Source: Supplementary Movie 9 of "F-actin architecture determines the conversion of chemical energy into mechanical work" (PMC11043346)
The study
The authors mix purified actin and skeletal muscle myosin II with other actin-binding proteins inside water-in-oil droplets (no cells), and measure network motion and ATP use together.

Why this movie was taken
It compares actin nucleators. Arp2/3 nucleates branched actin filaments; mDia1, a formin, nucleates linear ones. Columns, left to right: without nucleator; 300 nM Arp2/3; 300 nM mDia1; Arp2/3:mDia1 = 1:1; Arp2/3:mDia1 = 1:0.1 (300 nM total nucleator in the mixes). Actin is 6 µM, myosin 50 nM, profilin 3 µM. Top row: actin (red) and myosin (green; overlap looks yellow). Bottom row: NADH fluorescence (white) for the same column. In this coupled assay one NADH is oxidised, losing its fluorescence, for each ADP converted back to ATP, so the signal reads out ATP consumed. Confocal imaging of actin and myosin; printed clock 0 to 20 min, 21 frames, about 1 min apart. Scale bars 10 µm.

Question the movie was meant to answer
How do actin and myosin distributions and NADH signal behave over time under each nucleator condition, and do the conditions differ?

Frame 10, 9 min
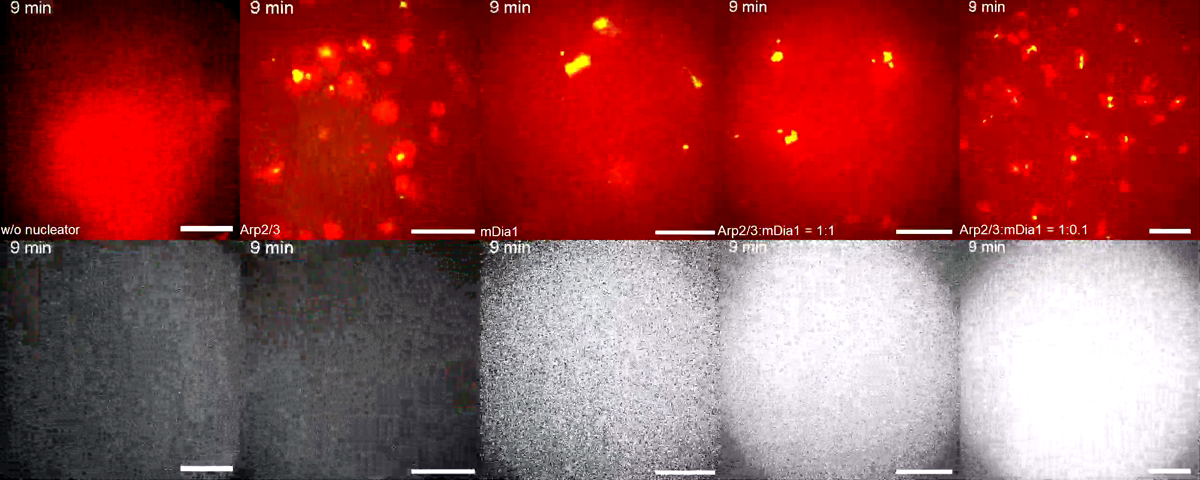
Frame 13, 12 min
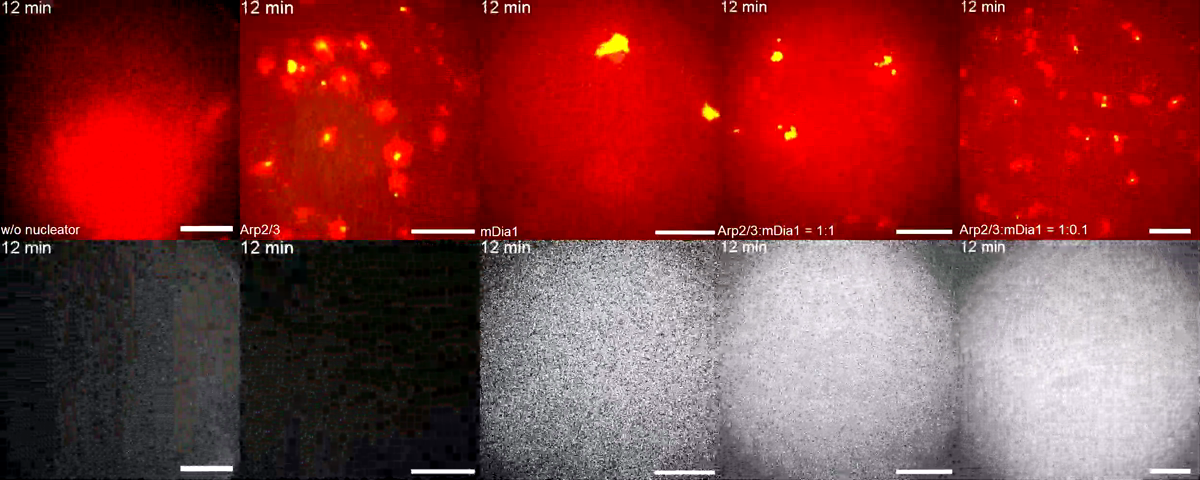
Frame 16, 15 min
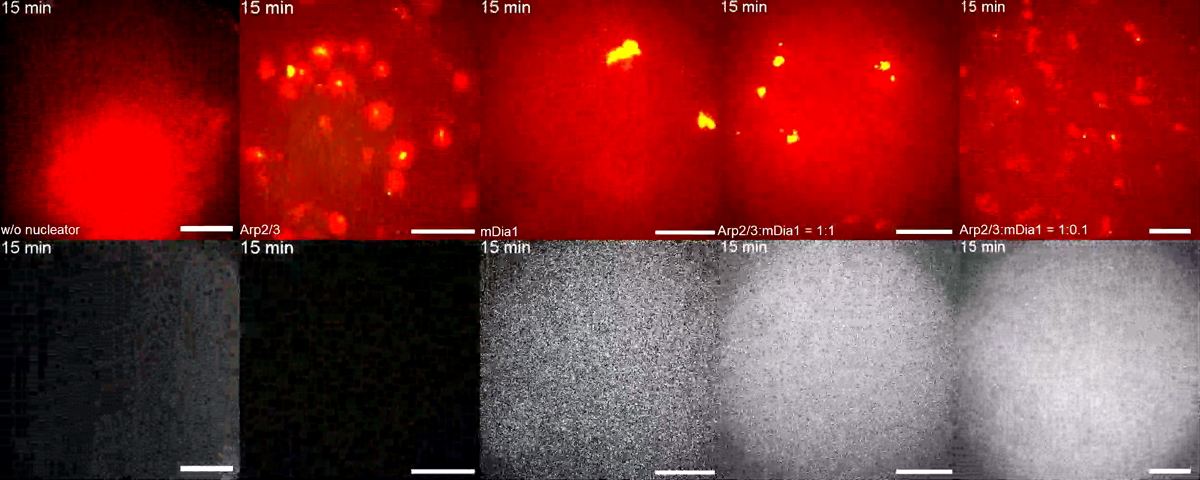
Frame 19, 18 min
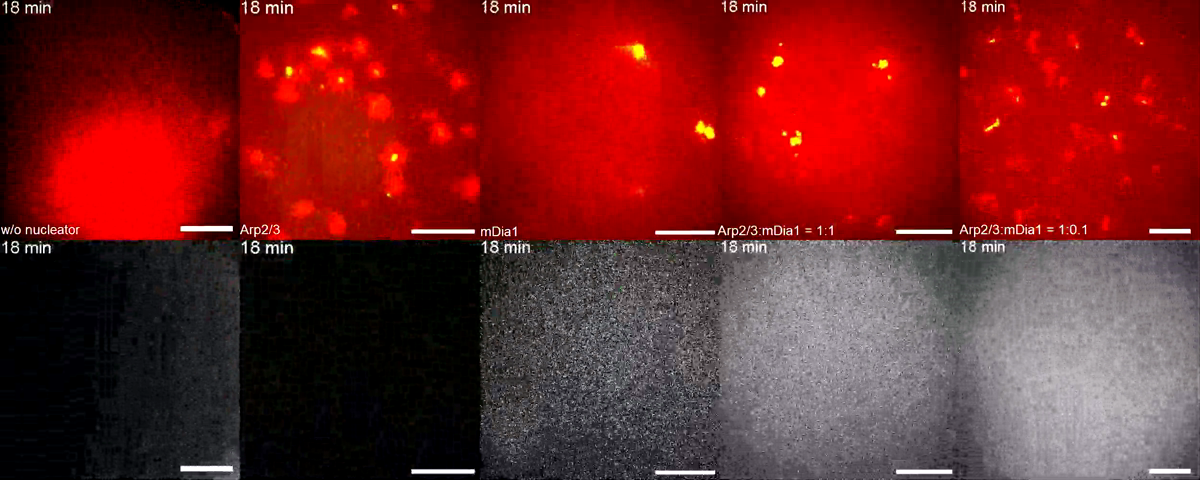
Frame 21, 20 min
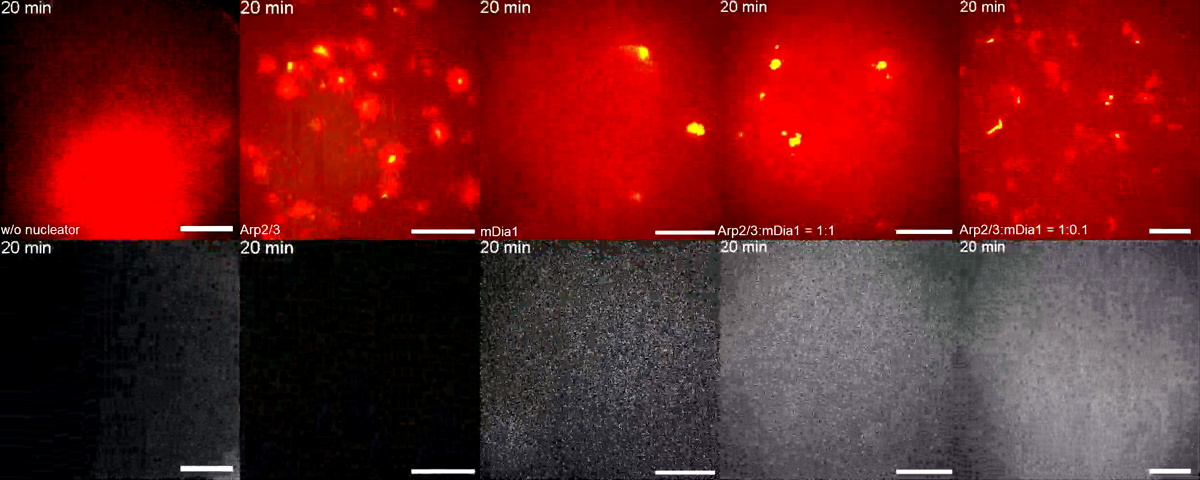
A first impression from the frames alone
NADH loss slows without nucleator as the actin body condenses, while Arp2/3 keeps falling to the floor. In the frames the two droplets dim together to about 8-9 min and look similarly dark. They then part: Arp2/3 goes on to the display floor by about 12-13 min, whereas the no-nucleator droplet dims slowly and still shows residual signal at 18-20 min. The slowing overlaps the time when the actin body becomes compact and nearly stops (9-15 min). My notes recorded the crossing but not this change of slope. Inference: once the connected network has contracted, its myosin may be loaded, crowded or cut off from most filaments and so cycle more slowly, whereas myosin in separate Arp2/3 clumps never reaches that state. Alternatives are slower coupling enzymes at low NADH, a higher background or display offset in one droplet, or Arp2/3 simply clipping earlier.

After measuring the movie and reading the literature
Late NADH flattening fits fuel running out
In one droplet the fuel-use signal flattens after about 10 minutes while the Arp2/3 droplet goes black, but across the three distinct droplets without additives the flattening has no fixed timing relative to network condensation, so it more likely marks the signal nearing its floor over an uneven background than myosin slowing down.

The cause cannot be settled from these movies: that needs raw background-subtracted traces and a run with excess NADH. The change of slope itself is seen. In Movie 9 the droplet without nucleator and the Arp2/3 droplet lose NADH signal at about 25 grey levels per minute until about 9 minutes. The first then slows to about 5 per minute, while the second goes on to display black by 12-13 minutes.

The proposed meaning, that myosin slows once its network condenses, is not supported. Three distinct droplets at 50 nM myosin without additives were available, and the NADH break falls differently in each. In Movie 8 the actin has gathered and nearly stopped by 7 minutes, yet loss continues until 12 minutes. In Movie 2 the break, at 8 minutes, comes before movement settles. In Movie 9 the two coincide at 9-10 minutes. So 1 of 3 contradicts the idea outright, 1 of 3 breaks too early for it, and 1 of 3 fits. Saturation hides any earlier slowing in Movie 8. Within Movie 9, actin motion falls to 38% of its range by 6-7 minutes with no change in NADH loss.

Display and background explain much of the contrast. One droplet, shown in Movies 1, 5 and 8, ends at 59, 24 and 21 grey levels. Arp2/3 droplets level off at a visible plateau where the floor is not clipped, in 2 of 2. The leftover light in Movie 9 slopes from 1 at the left to 39 at the right, and a corner brightens while the droplet dims. Dissolved NADH should be well mixed (inference). Movie 10 repeats the pattern because it shows the same droplet.

Some evidence goes the other way. The late loss is larger in the middle of the droplet than at its edges, so part of it may be real NADH; a test of its spatial shape was too weak to decide. Only this droplet fades slowly: from 40 to 10 grey above floor takes 5.6 minutes, against 0.9-1.8 in four others. The published mean without Arp2/3 also levels near 0.03-0.04 while 60 nM Arp2/3 reaches zero, after background subtraction.

The paper plots this flattening in Figs. 1g, 2h, 3h and Supplementary Figs. 7E and 10D, and the text read does not comment on it. NADH was chosen to run out in about 20 minutes, so flattening is expected. The authors propose load-dependent hydrolysis for crosslinked and sparsely branched networks; a later preprint ties dissipation to mechanical state by calorimetry (PMC13320965). The observation stands for one droplet pair, its biological reading does not, and interest is low.

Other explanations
1. A small real NADH remainder consumed slowly, by coupling enzymes at low NADH or PEP: 18%. For: droplet-shaped tail loss, break near the bottom of the range, published means level near 0.03-0.04 rather than 0. Against: 4 other droplets measured the same way fall from 40 to 10 grey above floor in 0.9 to 1.8 min, S9 in 5.6.
2. Myosin slows as the network condenses (first reader): 8%. For: in S9 break (9.7) and settling of motion (9) coincide; the authors invoke load-dependent hydrolysis in contracted aggregates. Against: S8 continues for about 5 min after condensing; S2 breaks while still contracting; S9 motion falls to 38% of its range by 6-7 min with loss unchanged.
3. Bleaching or focus drift alone: 4%. The protein-free control stays near 1.0 for 20 min, but after bleach correction; drift could contribute to the changing corner.

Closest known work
PMC11043346 (source, opened) is nearest: it plots the flattening, sets NADH to run out in about 20 min and proposes load-dependent hydrolysis for crosslinked and 6 nM Arp2/3 networks. It does not link a slope break without nucleator to condensation; that link is all that would be new, and it is not supported here.
PMC13320965 (passages opened; bioRxiv 2026): calorimetry, dissipation depends on mechanical state and falls at high myosin, with load-dependent ATPase offered as cause. It varies motor abundance and crosslinker, and its 3D samples do not contract at large scale.
PMC3388086 (title and abstract opening only): contraction of composite active actin networks. Five searches returned no study of ATP use before and after actomyosin condensation in droplets; absence from these searches is weak evidence.

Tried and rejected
My first version said S8 loses NADH 'at its fastest' after condensing and used S2 as a second clear case. Both are withdrawn: S8 is saturated earlier, and S2 is still contracting when its NADH stops. 
Block correlation of the tail-loss map with the early-loss map was 0.31, but the positive control (early against early) gave only 0.38, so this test cannot separate NADH from background. 
A first corner reading included the scale bar and was redone. S10 '0 nM Arp2/3' is the same droplet as S9, not a repeat. S2 correlated 0.92 with S9 at one time but looks different frame by frame. The alpha-actinin droplet's plateau (about 108) equals its top-right corner, so it is background. S5 repeats NADH values at 8-10 min and was not used for rates.

